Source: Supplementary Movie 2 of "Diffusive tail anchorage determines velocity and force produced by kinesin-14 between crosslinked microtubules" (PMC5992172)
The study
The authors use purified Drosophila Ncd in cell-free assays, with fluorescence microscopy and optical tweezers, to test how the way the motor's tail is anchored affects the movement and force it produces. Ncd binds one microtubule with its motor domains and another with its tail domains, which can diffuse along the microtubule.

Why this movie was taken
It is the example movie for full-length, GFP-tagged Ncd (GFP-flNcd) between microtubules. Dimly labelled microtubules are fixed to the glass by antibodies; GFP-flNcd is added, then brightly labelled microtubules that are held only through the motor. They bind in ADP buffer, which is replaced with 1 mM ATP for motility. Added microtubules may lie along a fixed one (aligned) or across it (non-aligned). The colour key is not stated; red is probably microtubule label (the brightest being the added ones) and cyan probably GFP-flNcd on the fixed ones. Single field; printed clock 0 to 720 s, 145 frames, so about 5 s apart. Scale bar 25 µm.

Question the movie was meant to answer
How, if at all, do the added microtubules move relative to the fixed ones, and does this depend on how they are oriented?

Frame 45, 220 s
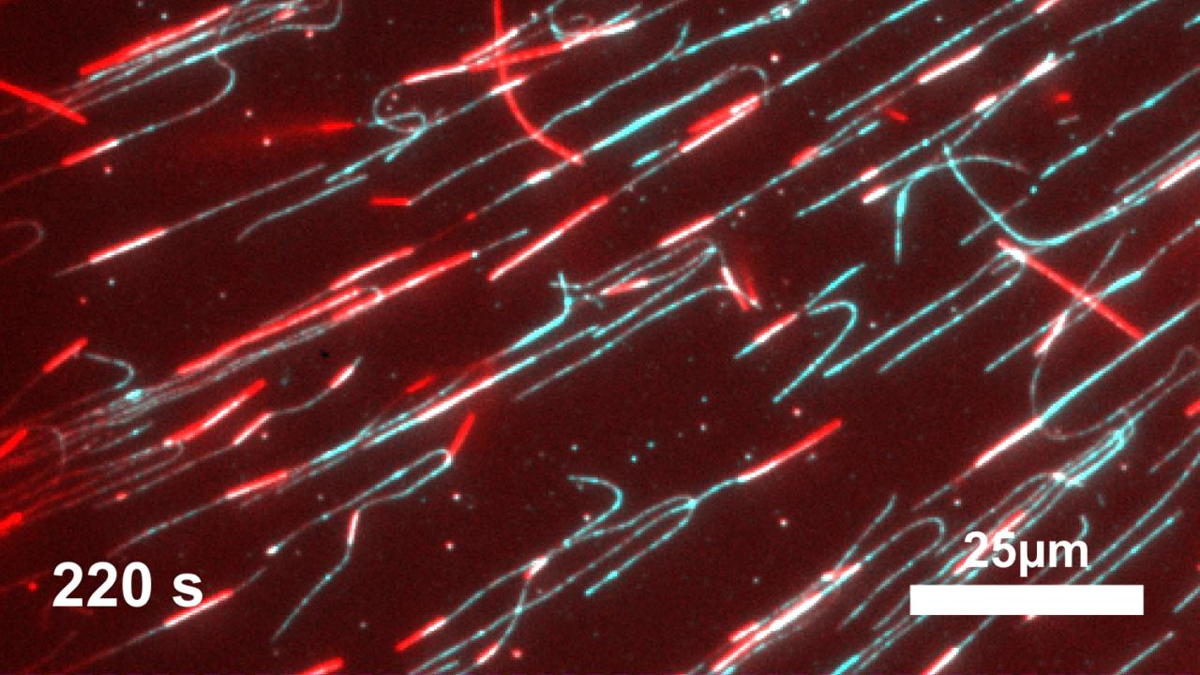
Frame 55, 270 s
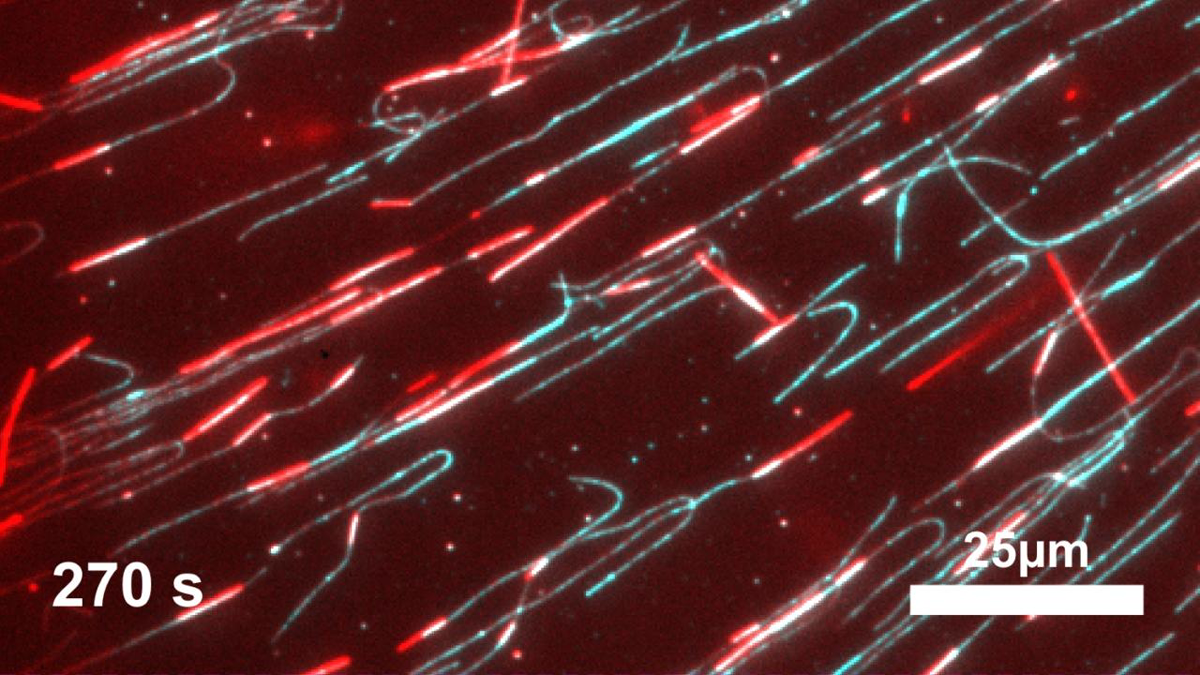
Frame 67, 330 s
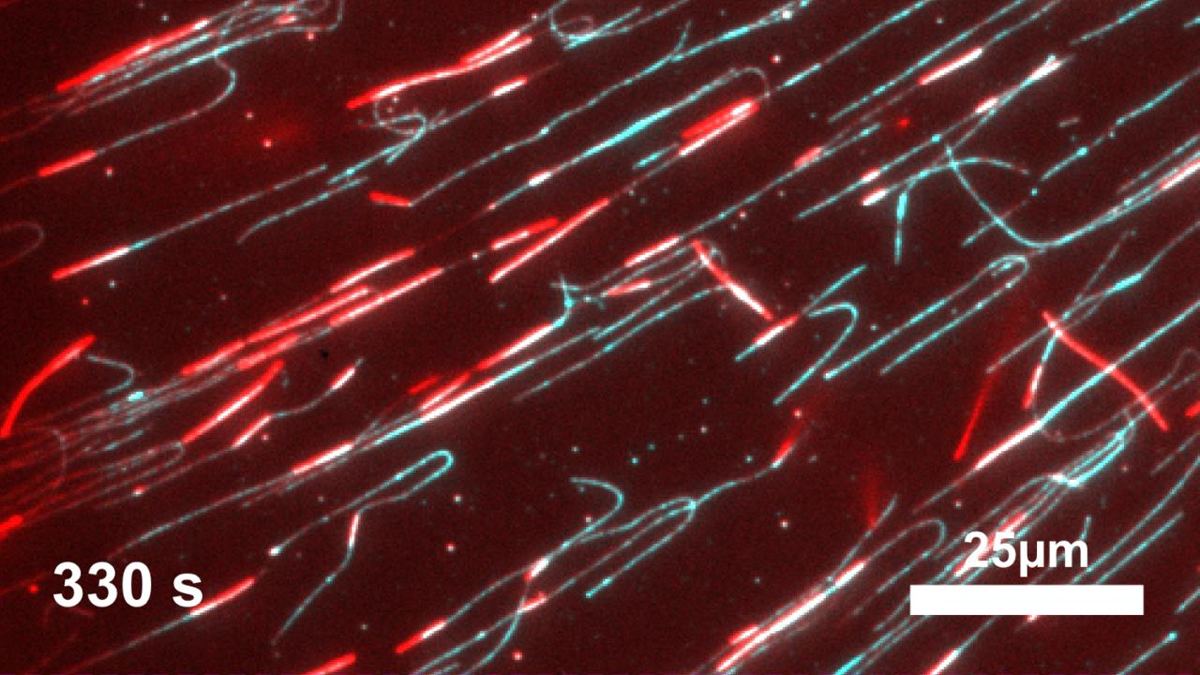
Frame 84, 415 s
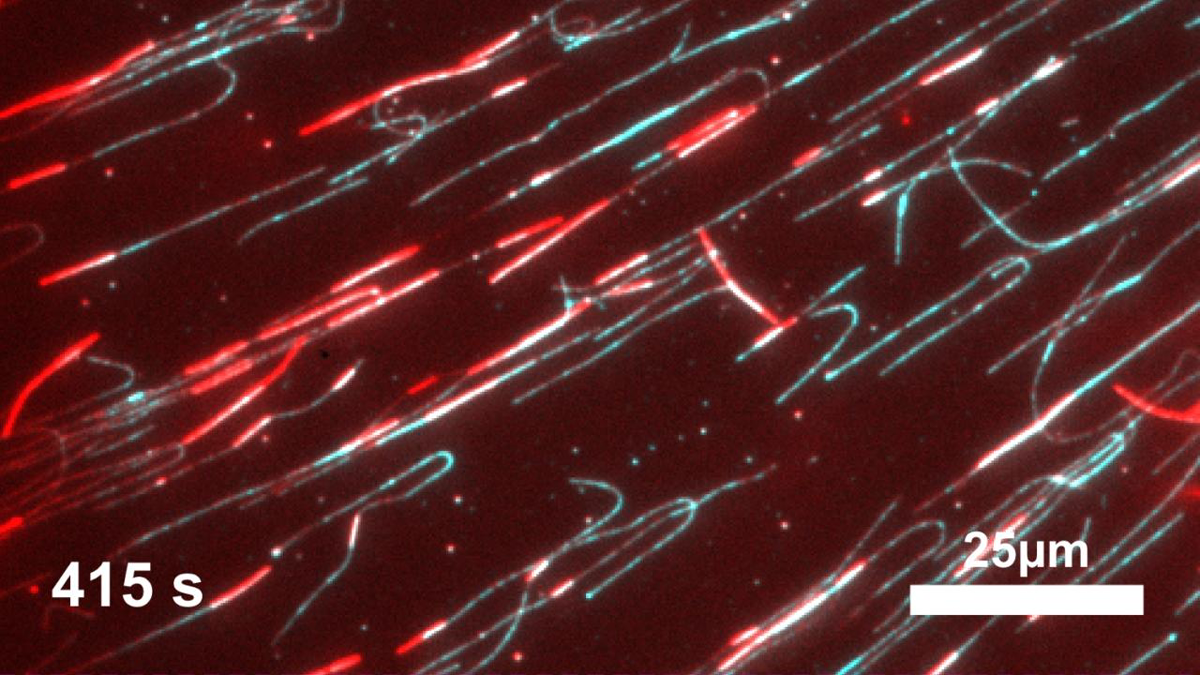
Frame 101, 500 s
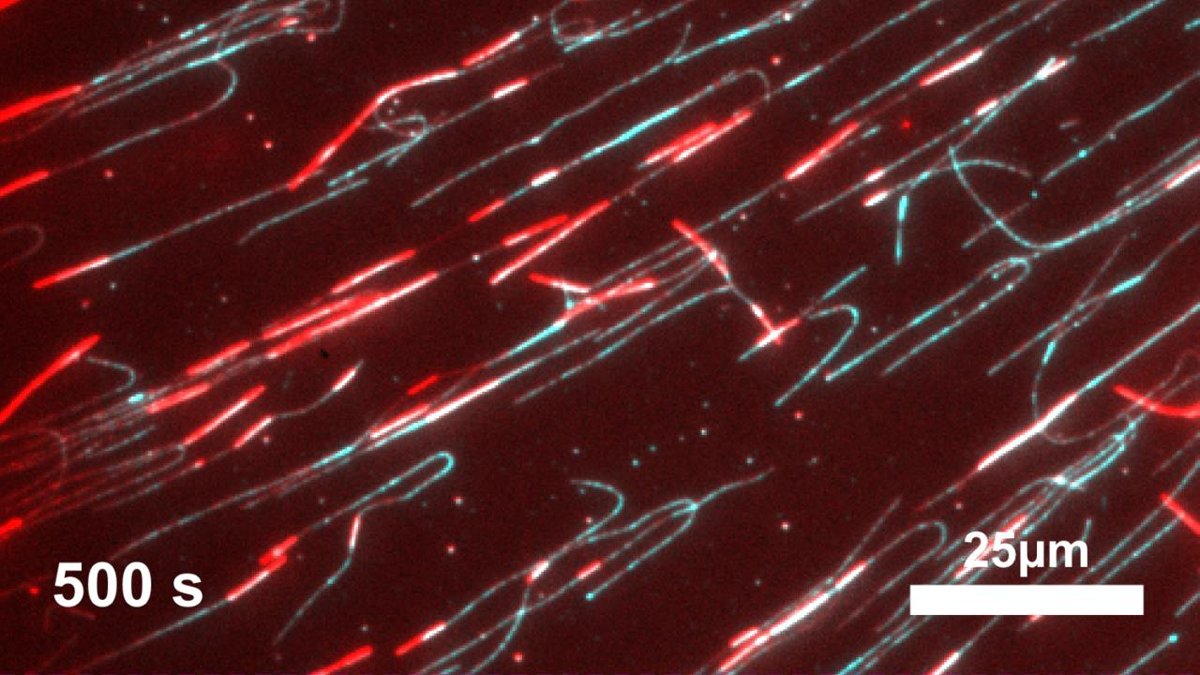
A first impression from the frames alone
Two added microtubules separate fast, linger for about 150 s near end-to-end overlap, then part. The notes measure a joint length growing from about 8 to 11 µm (225-270 s), then by under 1 µm (270-330 s) and about 1 µm more by 415 s. The pair parts near 430 s and a 4 µm gap opens by 500 s. Sliding therefore slows just as the overlap between the two added filaments becomes short, and recovers after parting. The notes considered only opposite polarity or two fixed tracks. I infer that Ncd may also crosslink added to added filament, and that motors or diffusing tails confined in the last short overlap resist its loss. That would be an overlap-preserving brake from a motor alone, without a separate passive crosslinker.

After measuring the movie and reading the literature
Separating microtubules pause as one carries the other
In one event, two microtubules being slid apart by the motor Ncd nearly stop separating for about 65 s, not because both halt but because the longer one keeps moving and the shorter one drifts back with it; whether a brake is responsible is untested.

What cannot be tested comes first: this is one event, GFP is saturated, filament polarity is unmarked, and crossing filaments touch both microtubules. The cause is untested. Of three shrinking overlaps at this site, one shows a plateau and two do not.

Seen. A short added microtubule (A, about 5 µm) and a long one (B, about 8 µm) lie on the same oblique fixed filament from frame 46 and move apart. Joint length grows from 8.5 to 10.6 µm in 20 s, reaches 11.6 at frame 60, stays at 11.7-11.9 for about 60 s, then grows until they part at frames 86-87. The reader's pause is real, and a wide, GFP-rich band shows that the added microtubules overlap.

The pause is not a joint halt. B's rear keeps moving at 15-17 nm/s through the plateau, while A moves backwards at 9 nm/s. My first measurement, that B nearly stopped, came from the bending of its front half and is withdrawn. Co-movement supports the reader's inference that Ncd also links added to added microtubule.

For a brake: A moves against its earlier direction while overlap stays near-constant, and GFP in the band brightens as it first narrows. Against: the B-fixed overlap runs to zero at a steady 26 nm/s and the A-fixed overlap shrinks while A speeds up, although crossing filaments may pull them; in frames 75-86, with the overlap shortest, GFP disperses instead of concentrating; and parting frees nothing at once. A stays still for 40 s and both speed up only 50-55 s later, when B's rear reaches the fork and A's tip passes the crossing filament.

Inferred. A's fast run ends when its tip meets a second fixed filament. Later, with its tip free, drag through crosslinks carries it back with B, until the tip reaches that filament again. Tip contact does not explain frames 60-73, so a weak holding force from the motor is not excluded. Ncd slides only antiparallel pairs, so opposite motion on one track means that at least one is not driven by that track.

No source figure or passage read reports this; the paper assigns overlap-holding to Ase1. The nearest paper opened, PMC7244531, shows locking and conflict between tracks but not this co-movement in the passages read. Braun et al 2017, unread, may cover the principle. Movies 1 and 3 show no such pair.

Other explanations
1) Overlap-holding force from confined Ncd alone (about 20%). For: A moves backwards with B while overlap stays near-constant; peak GFP sum rises 2941 to 3354 as the band narrows (frames 47-59) and excess GFP changes by only about 20% in frames 57-73. Against: 2 of 3 shrinking overlaps do not brake (B-fixed goes 1.16 to 0 µm at a steady 26 nm/s; A-fixed shrinks from over 2 to about 0.4 µm while A speeds up, though crossing filaments may be pulling both); B's rear keeps a similar speed throughout; in frames 75-86, at the shortest overlap, GFP disperses; parting does not release A.
2) A locked to the fixed filament, drive simply lost as overlap shortens (about 10%). For: A does not move for 40 s after parting. Against: A moved back about 0.6 µm, and locked parallel Ncd microtubules move under 0.3 µm.
3) Restoring force from the A-fixed overlap, since A overhangs that filament's end (about 7%). For: backward motion lengthens that overlap. Against: the same overlap later shrinks without resistance; not separable here.
4) Artefact, or no overlap between added filaments (about 3%): drift removed, wide red band and summed lengths show overlap.
Withdrawn: that B's pause coincided with its upper end swinging; B's rear did not pause.

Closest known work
Nearest opened: PMC7244531 (passages). Same motor; antiparallel microtubules slide, 31 parallel ones were locked (under 0.3 µm movement), and a microtubule can be locked on one template while sliding on another. Left as new: one mobile microtubule carried backwards with another at near-constant overlap. PMC5992172 (source, opened): slow aligned versus fast non-aligned sliding and Ase1's entropic brake against Ncd; no Ncd-alone brake. Braun et al 2017 Nat Chem Biol, 'Changes in microtubule overlap length regulate kinesin-14-driven microtubule sliding': cited in checks, not found by search, NOT opened; by title it may already cover overlap-dependent slowing by kinesin-14, so novelty is capped. PMC6200392 (abstract only, NOT opened): PRC1/Kif4A end-tags stall sliding; different proteins.

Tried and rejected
Red-maximum kymograph: saturated, inner ends invisible; replaced by intensity summed across the filament. Joint length where A merges with the crossing microtubule (frames 51-59, 75-86): inflated by about 1.7 µm. B's front speed as straight-line distance from the fork: rejected for frames 60-73 after tracking B's rear. Edge fits after frame 75: jump between edges, not used; A rear edge at frames 47-50 likewise. The edge detector was checked on the visible ends after parting: it finds B's rear receding and A's still, as the threshold method does, offset by about 0.05-0.4 µm. Motor counts were not attempted because of saturation.

